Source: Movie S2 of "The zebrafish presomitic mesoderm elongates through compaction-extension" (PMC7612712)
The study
The authors use 3D tissue measurements, photolabelling and cell tracking to ask how the presomitic mesoderm (PSM), the tissue that is progressively segmented into somites, changes shape during mid-to-late somitogenesis in zebrafish embryos.

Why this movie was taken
To follow how groups of cells at different positions along the PSM behave over time. Embryos were injected at the one-cell stage with mRNA for KikGR, a nuclear photoconvertible protein that switches from green to red fluorescence under UV light. Unconverted nuclei are shown in cyan, converted ones in red. Three dorsoventral stripes along the PSM of one live, anaesthetised embryo were converted with a UV laser on a confocal microscope; the posterior label is at bottom right. The tail was free of agarose. Single view, 28°C, 2 hours of imaging (about four somite stages); the movie then rewinds to the original label positions, so the closing part runs backwards in time. Exact stage, frame interval and scale are not given.

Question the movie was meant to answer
What happens to the shape and position of each labelled group of cells over time, and does it depend on where along the PSM the label lies?

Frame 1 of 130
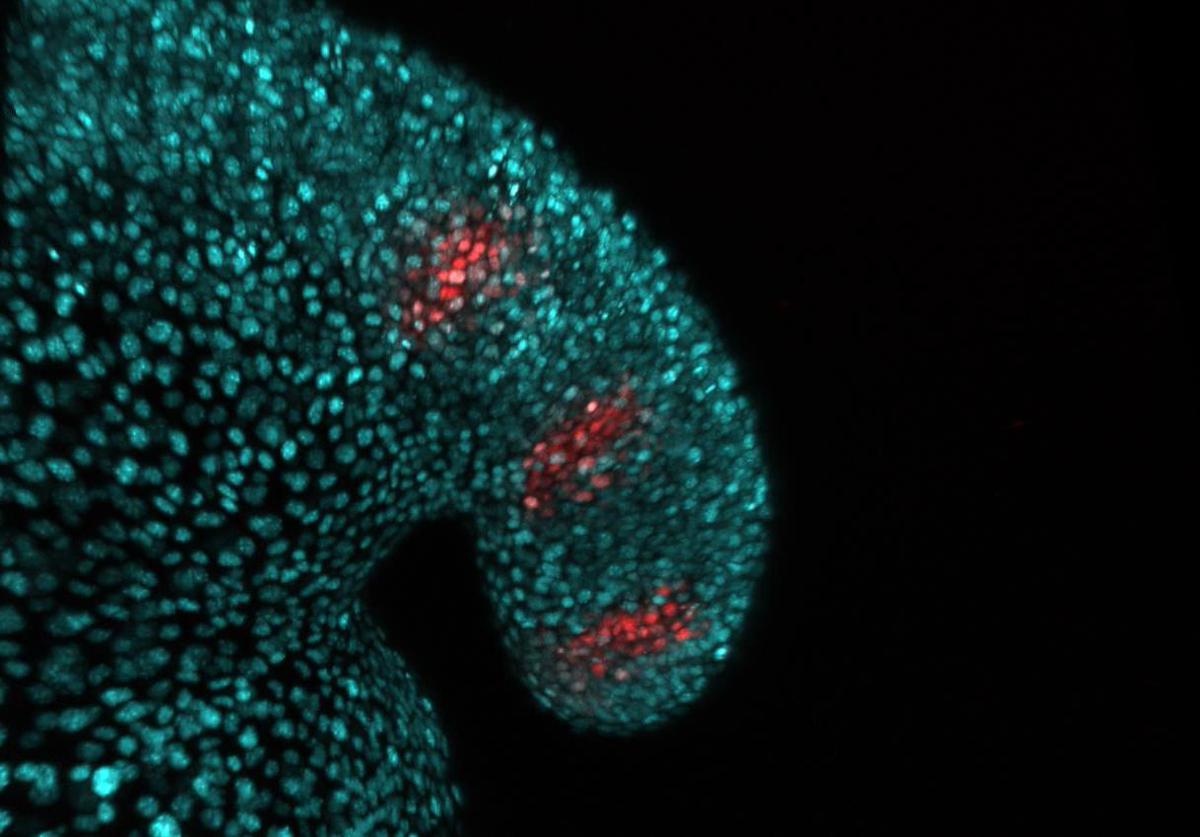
The zebrafish tail is elongating here while its presomitic mesoderm (PSM), one strip on each side of the neural tube and notochord, is turned into somites. From other work, progenitors in the tailbud supply the PSM posteriorly, where Wnt and Fgf signalling is high and cells swap neighbours readily. As cells come to lie more anteriorly they mature, mix less and pack into firmer tissue, and the segmentation clock sets when each somite buds off at the anterior end. The PSM's shape therefore depends on cell supply, cell loss to somites, and deformation of the tissue itself, which is what the labels test. Converted KikGR stays in the cells that carried it, so each stripe is a physical tag: spreading would suggest mixing, and coherent thinning or lengthening would suggest tissue-scale strain.

At the start, the tail curves around a cleft separating its ventral side from the yolk region, with the tailbud at its free tip. Three compact groups of converted nuclei lie near the trunk, midway, and just short of the tip, each elongated roughly dorsoventrally. Partly converted nuclei at their margins blur the starting edges, so a few scattered pale nuclei cannot by themselves be taken as migration. No segment boundaries are clear with this nuclear label.

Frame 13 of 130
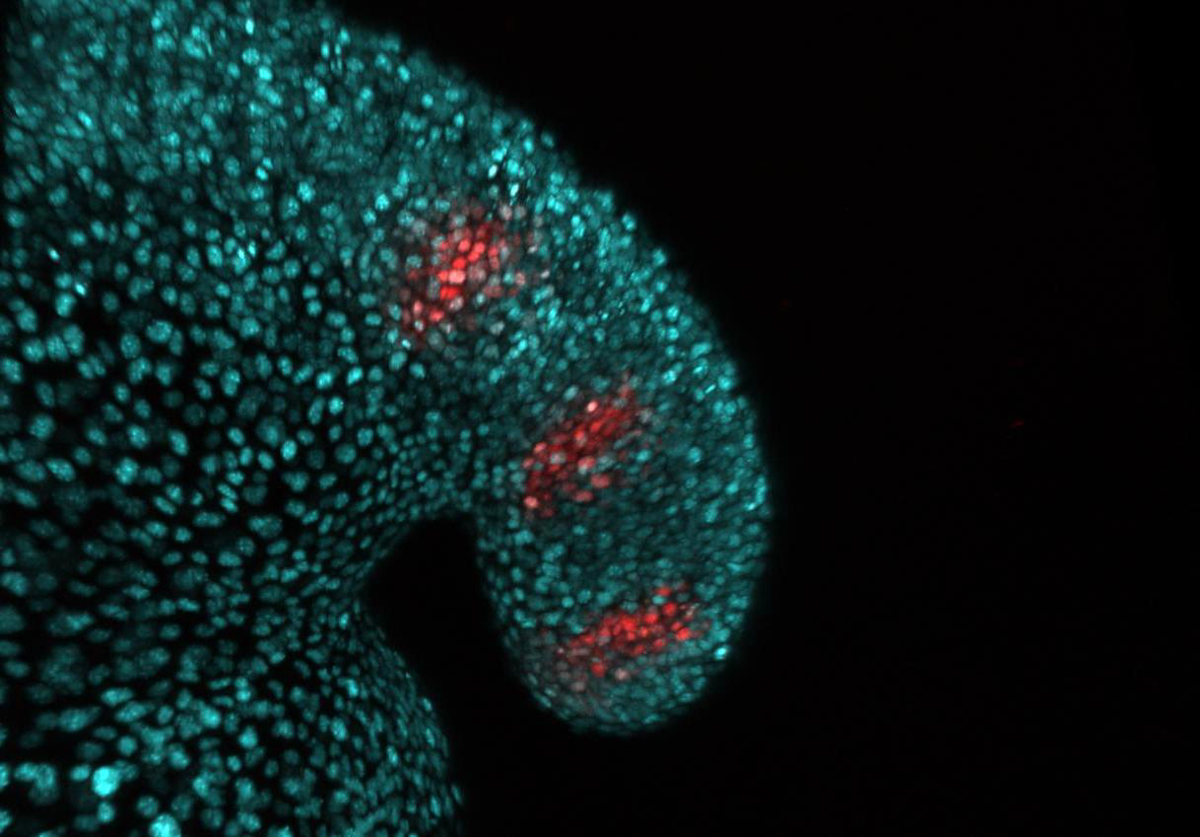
The PSM shows no visible change over this interval: all three labelled groups keep their position, outline and spacing, and the same individual converted nuclei can be picked out in the same arrangement. The tailbud has not advanced and the cleft beneath the tail has not widened.

This stillness extends even to the posterior group, where, from other work, cells near the tailbud exchange neighbours readily and should show at least some jostling within minutes. Nuclei throughout the skin and yolk region are equally fixed, and I see none dividing. The opening is therefore probably a held image of the starting label positions, or covers very little real time, so it cannot be read as evidence that the PSM is stiff or that its cells do not mix. It does give a firm reference for judging later strain and displacement of each group.

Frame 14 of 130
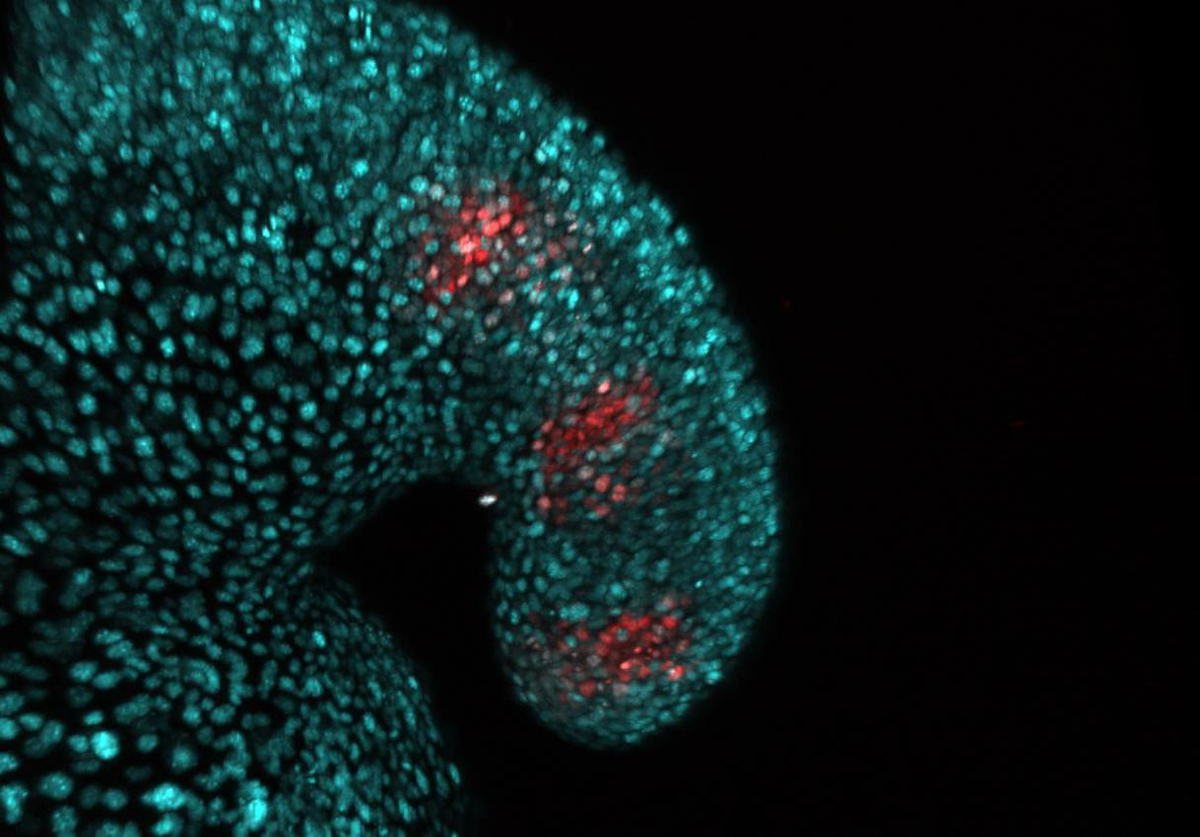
The tail is now visibly uncurling and lifting away from the yolk: the cleft beneath it widens and the tip moves farther from the trunk. The whole embryo also shifts somewhat, so spacing between labels is safer evidence than position. The middle and posterior groups have moved apart by about 15%, against about 3% between the anterior and middle ones, suggesting that the posterior PSM is lengthening, although unbending could contribute.

All three groups gain converted nuclei on their tipward side. At the two anterior groups these are paler, rounder nuclei posterior to a recognisable core stripe. They are probably cells at another depth, perhaps overlying skin, sliding relative to the PSM, since UV converts through tissue layers; PSM mixing is not excluded. The posterior group has become thicker along the axis and less orderly. Neighbour exchange near the tailbud would explain that, but several spaced nuclei along its tipward edge could belong to the same superficial layer, so the contrast with the anterior groups is not yet secure.

This abrupt change after complete stillness supports the earlier reading that the opening was a held image. The real time elapsed is unknown, so no rate can be inferred.

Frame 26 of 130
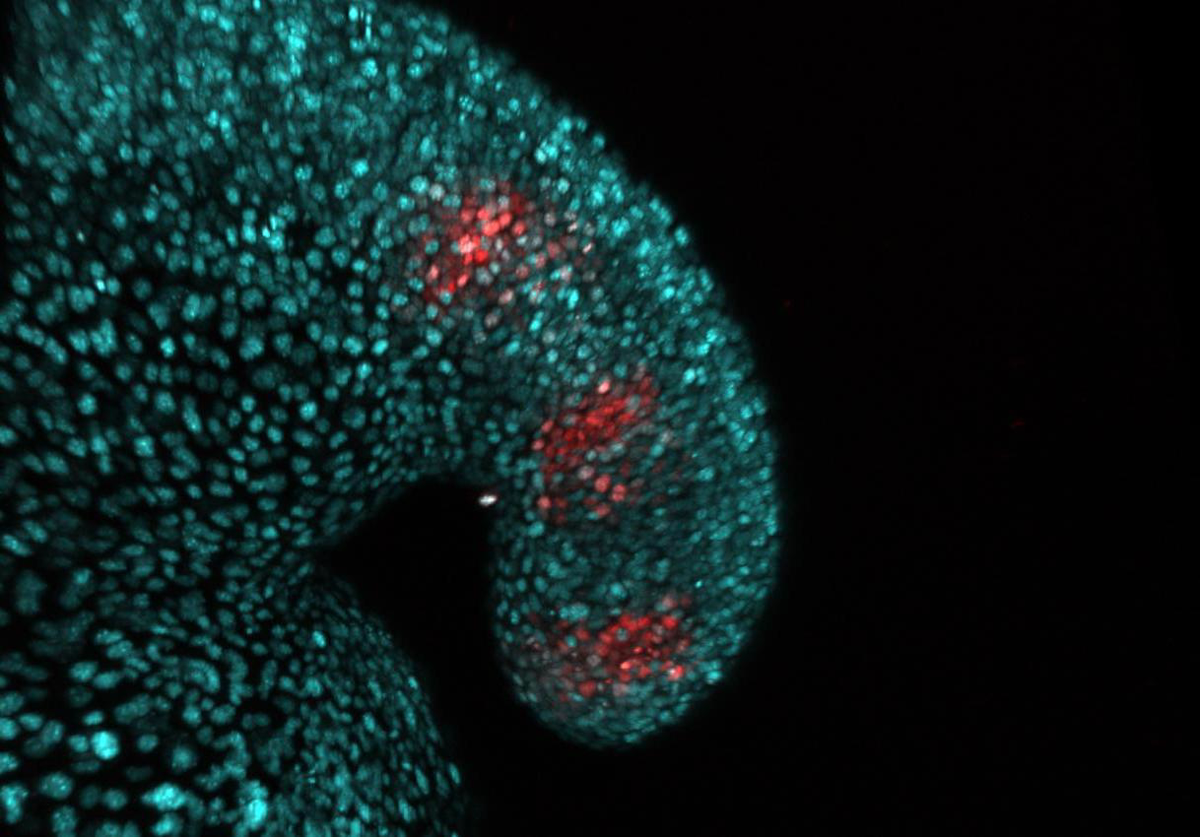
The PSM shows no visible change over this interval: all three labelled groups keep the same outlines and spacing, and individual converted nuclei hold the same arrangement, even in the posterior cluster near the tailbud. The skin and yolk nuclei are equally fixed and the tail has not uncurled further. Living tissue that had just shifted so clearly would not stop everywhere at once, so this is probably one recorded time point shown repeatedly, not a pause in elongation.

This corrects my earlier reading that only the opening was a held image: the movie apparently steps between widely spaced time points. The uncurling and the loosening of the posterior group therefore probably built up gradually over many minutes and only look sudden. Nuclei cannot be followed continuously across such a step, so neighbour exchange near the tailbud remains an inference from the group's changed shape.

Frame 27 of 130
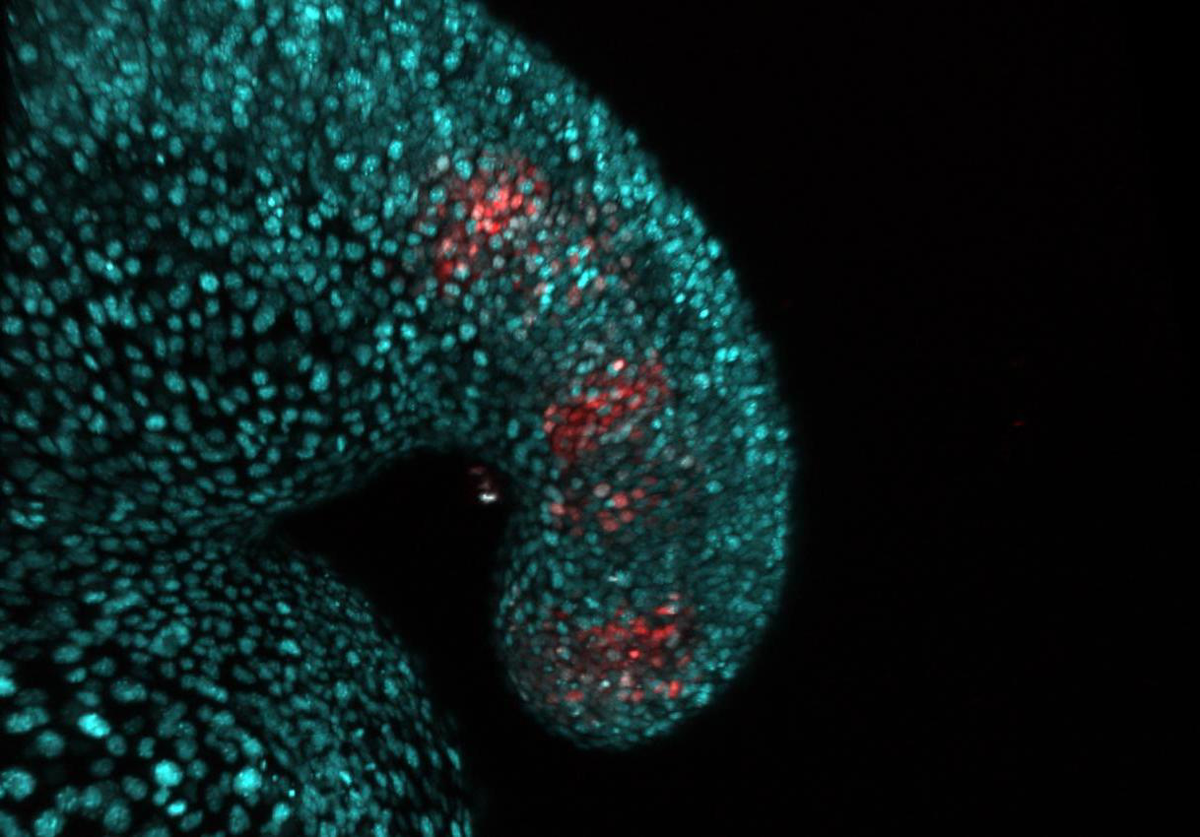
The tail continues to extend and free itself from the yolk: the cleft has deepened toward the trunk and the free part of the tail is longer. The anterior and middle cores have shifted trunkward while the posterior group has stayed near the tip. Spacing between neighbouring groups has grown by only a few per cent, so part of this shift is probably whole-embryo movement and unbending, with modest PSM lengthening.

The clearest change is at the middle label, where paler, rounder nuclei now form a separate patch posterior to the compact core, across a gap of mostly unlabelled nuclei. Pale nuclei beside the anterior core trail posteriorly too. The posterior group shows a similar split: a row of well-spaced converted nuclei now stands off from its tipward edge. The same direction at all three labels strengthens the idea of a separate layer, probably skin, sliding posteriorly relative to the PSM; random PSM mixing would not readily do this.

The middle core remains a coherent oblique stripe. The posterior group is looser, consistent with more neighbour exchange in less mature PSM, but part of that looseness is probably the departing row. The new step after stillness supports widely spaced time points.

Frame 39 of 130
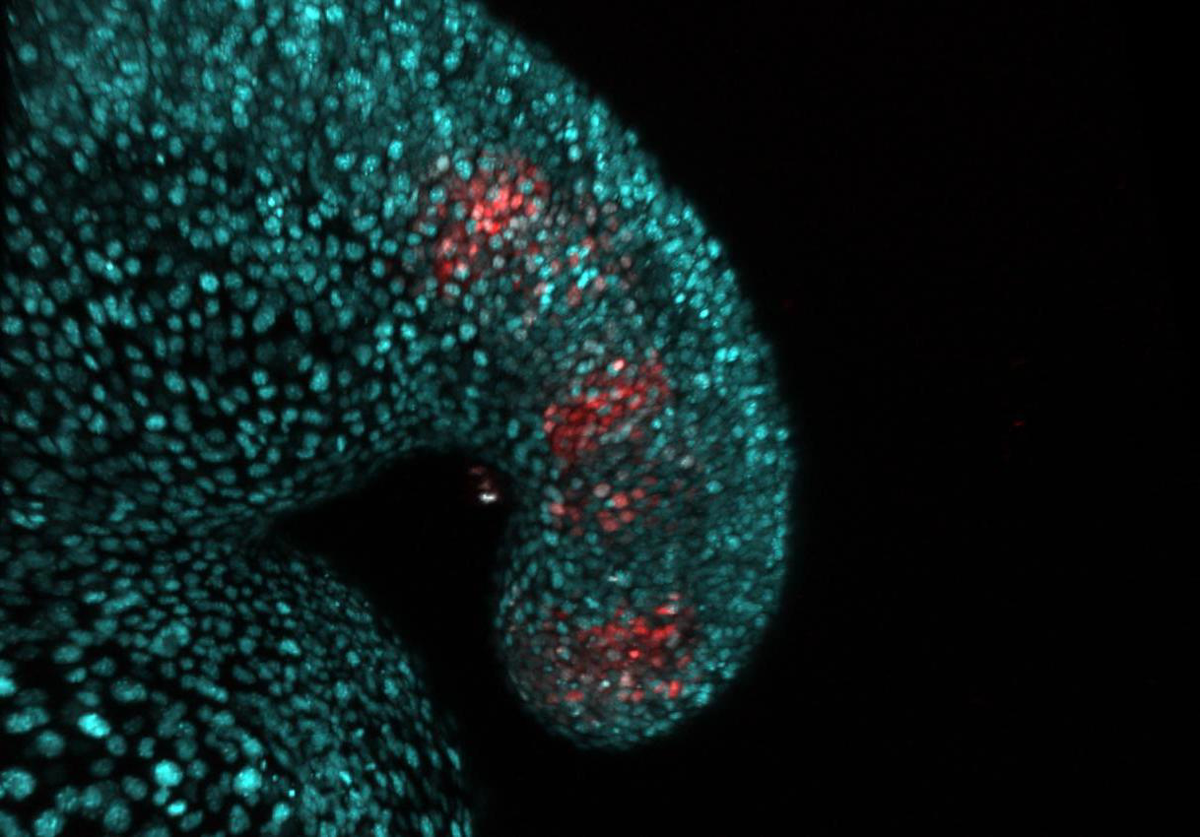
The PSM does not visibly change over this interval: all three labelled groups keep their outlines and spacing, the paler patch behind the middle core stays where it was, and even the loosely dispersed posterior group holds the same nuclear arrangement. The skin and yolk nuclei are equally fixed, so this is again probably one recorded time point held on screen, not a pause in elongation or a stiffening of the tissue.

Each hold so far has lasted 13 frames, so the whole movie, including its rewind, probably contains only about ten displayed states. Two hours of development would then be sampled at intervals of tens of minutes, perhaps close to one somite cycle (about 30 minutes at 28°C, from other work). Cells near the tailbud could exchange neighbours several times between such samples, so crowded PSM nuclei cannot be followed individually. The rounder nuclei of the patch behind the middle core can: a small cluster of them has the same arrangement here as at the previous time point. Cells that keep their neighbours this well behave like a coherent sheet, as skin would.

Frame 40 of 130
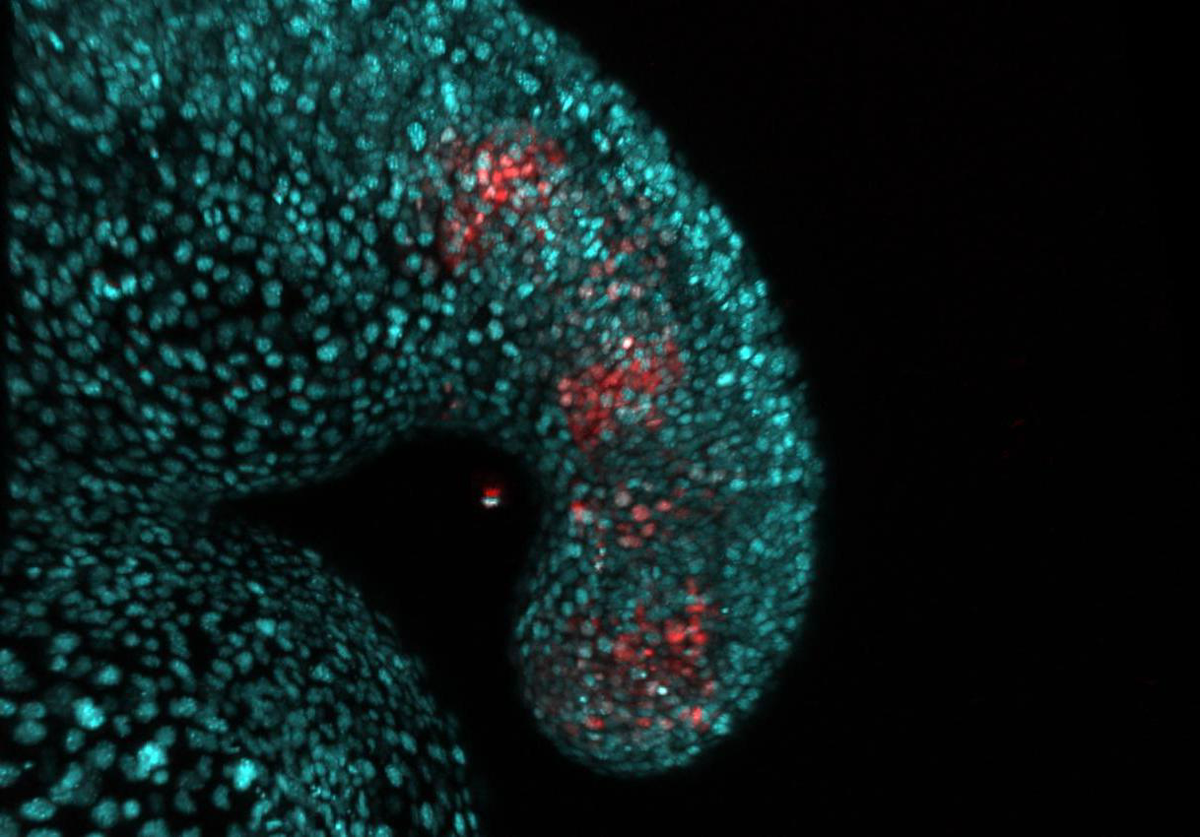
The tail lengthens again: the cleft has cut deeper toward the trunk, and the tip now lies farther beyond the dense part of the posterior label. The gap between the middle and posterior groups has grown by about a tenth, that between the anterior and middle ones by about half as much, so elongation is probably concentrated in posterior PSM and tailbud, although unbending still adds to it.

The dense part of the posterior group has become longer along the axis and more broken up, with unlabelled nuclei between its converted ones. Stretching combined with neighbour exchange would explain this. The middle core is still coherent but has thickened along the axis by roughly a third, so some axial spreading reaches mid-PSM. The anterior core remains compact, its ventral end now a thin tail, and no segment boundary is visible.

The paler nuclei have moved farther posteriorly from both anterior cores: one patch now nears the middle core, the other the posterior group. The row at the posterior group's tipward edge has also moved farther from its dense part, with the order and spacing of its nuclei preserved. Matching offsets at three levels strengthen the case for a separate layer, probably skin, sliding over the PSM, so proximity to the next core should not be read as PSM groups merging.

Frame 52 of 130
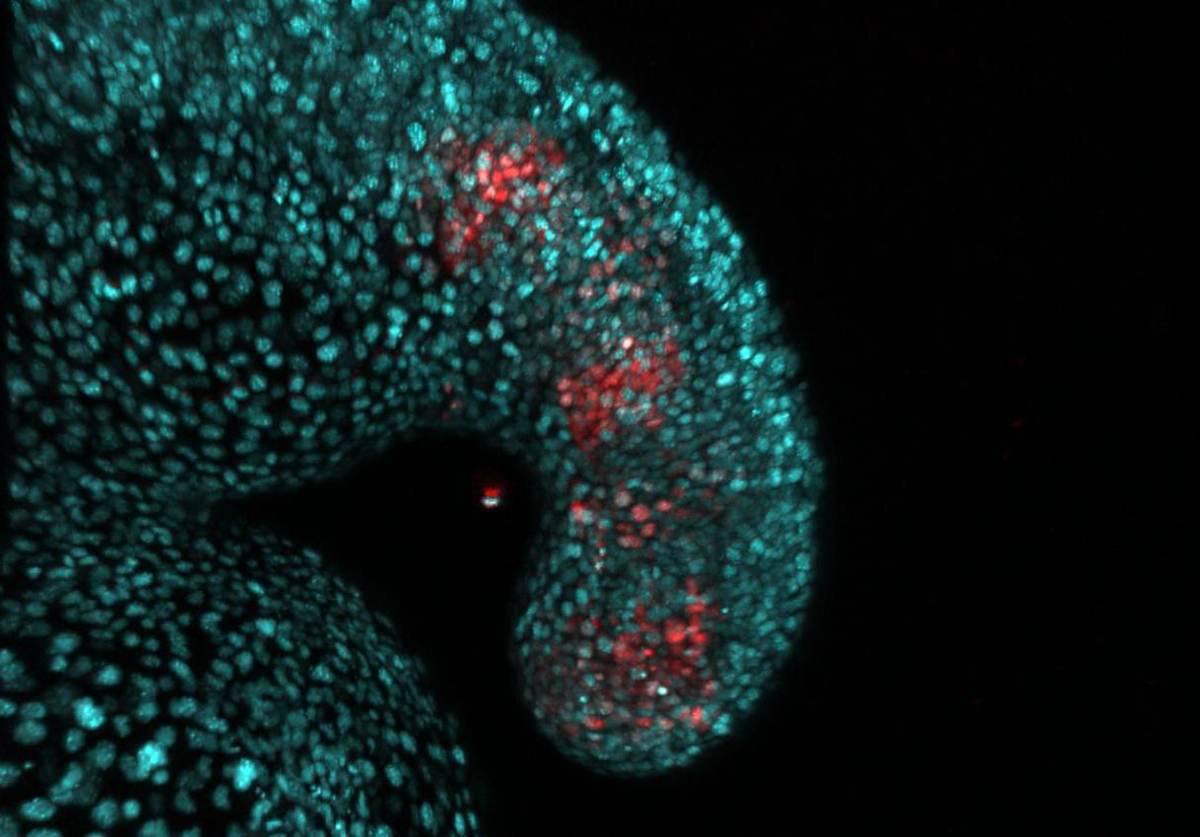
The PSM again shows no visible change: all three labelled groups, the paler patches posterior to the two anterior cores and the tailbud tip keep their arrangement nucleus for nucleus. This is a fourth held time point, not a pause in elongation. If the holds stay equal, ten states fill the movie, perhaps five forward and five rewound. Two hours spread over five time points would put them about 30 minutes apart, close to one somite cycle, though the real interval is not given.

The held state lets the groups be compared at one age. Converted nuclei in the middle core still lie mostly side by side, whereas those near the tailbud are interleaved with unlabelled neighbours. That contrast fits freer neighbour exchange posteriorly and firmer packing as PSM matures. Uneven conversion or overlapping depths could also make a group look mixed, so the loosening since the first time point is better evidence than this state alone.

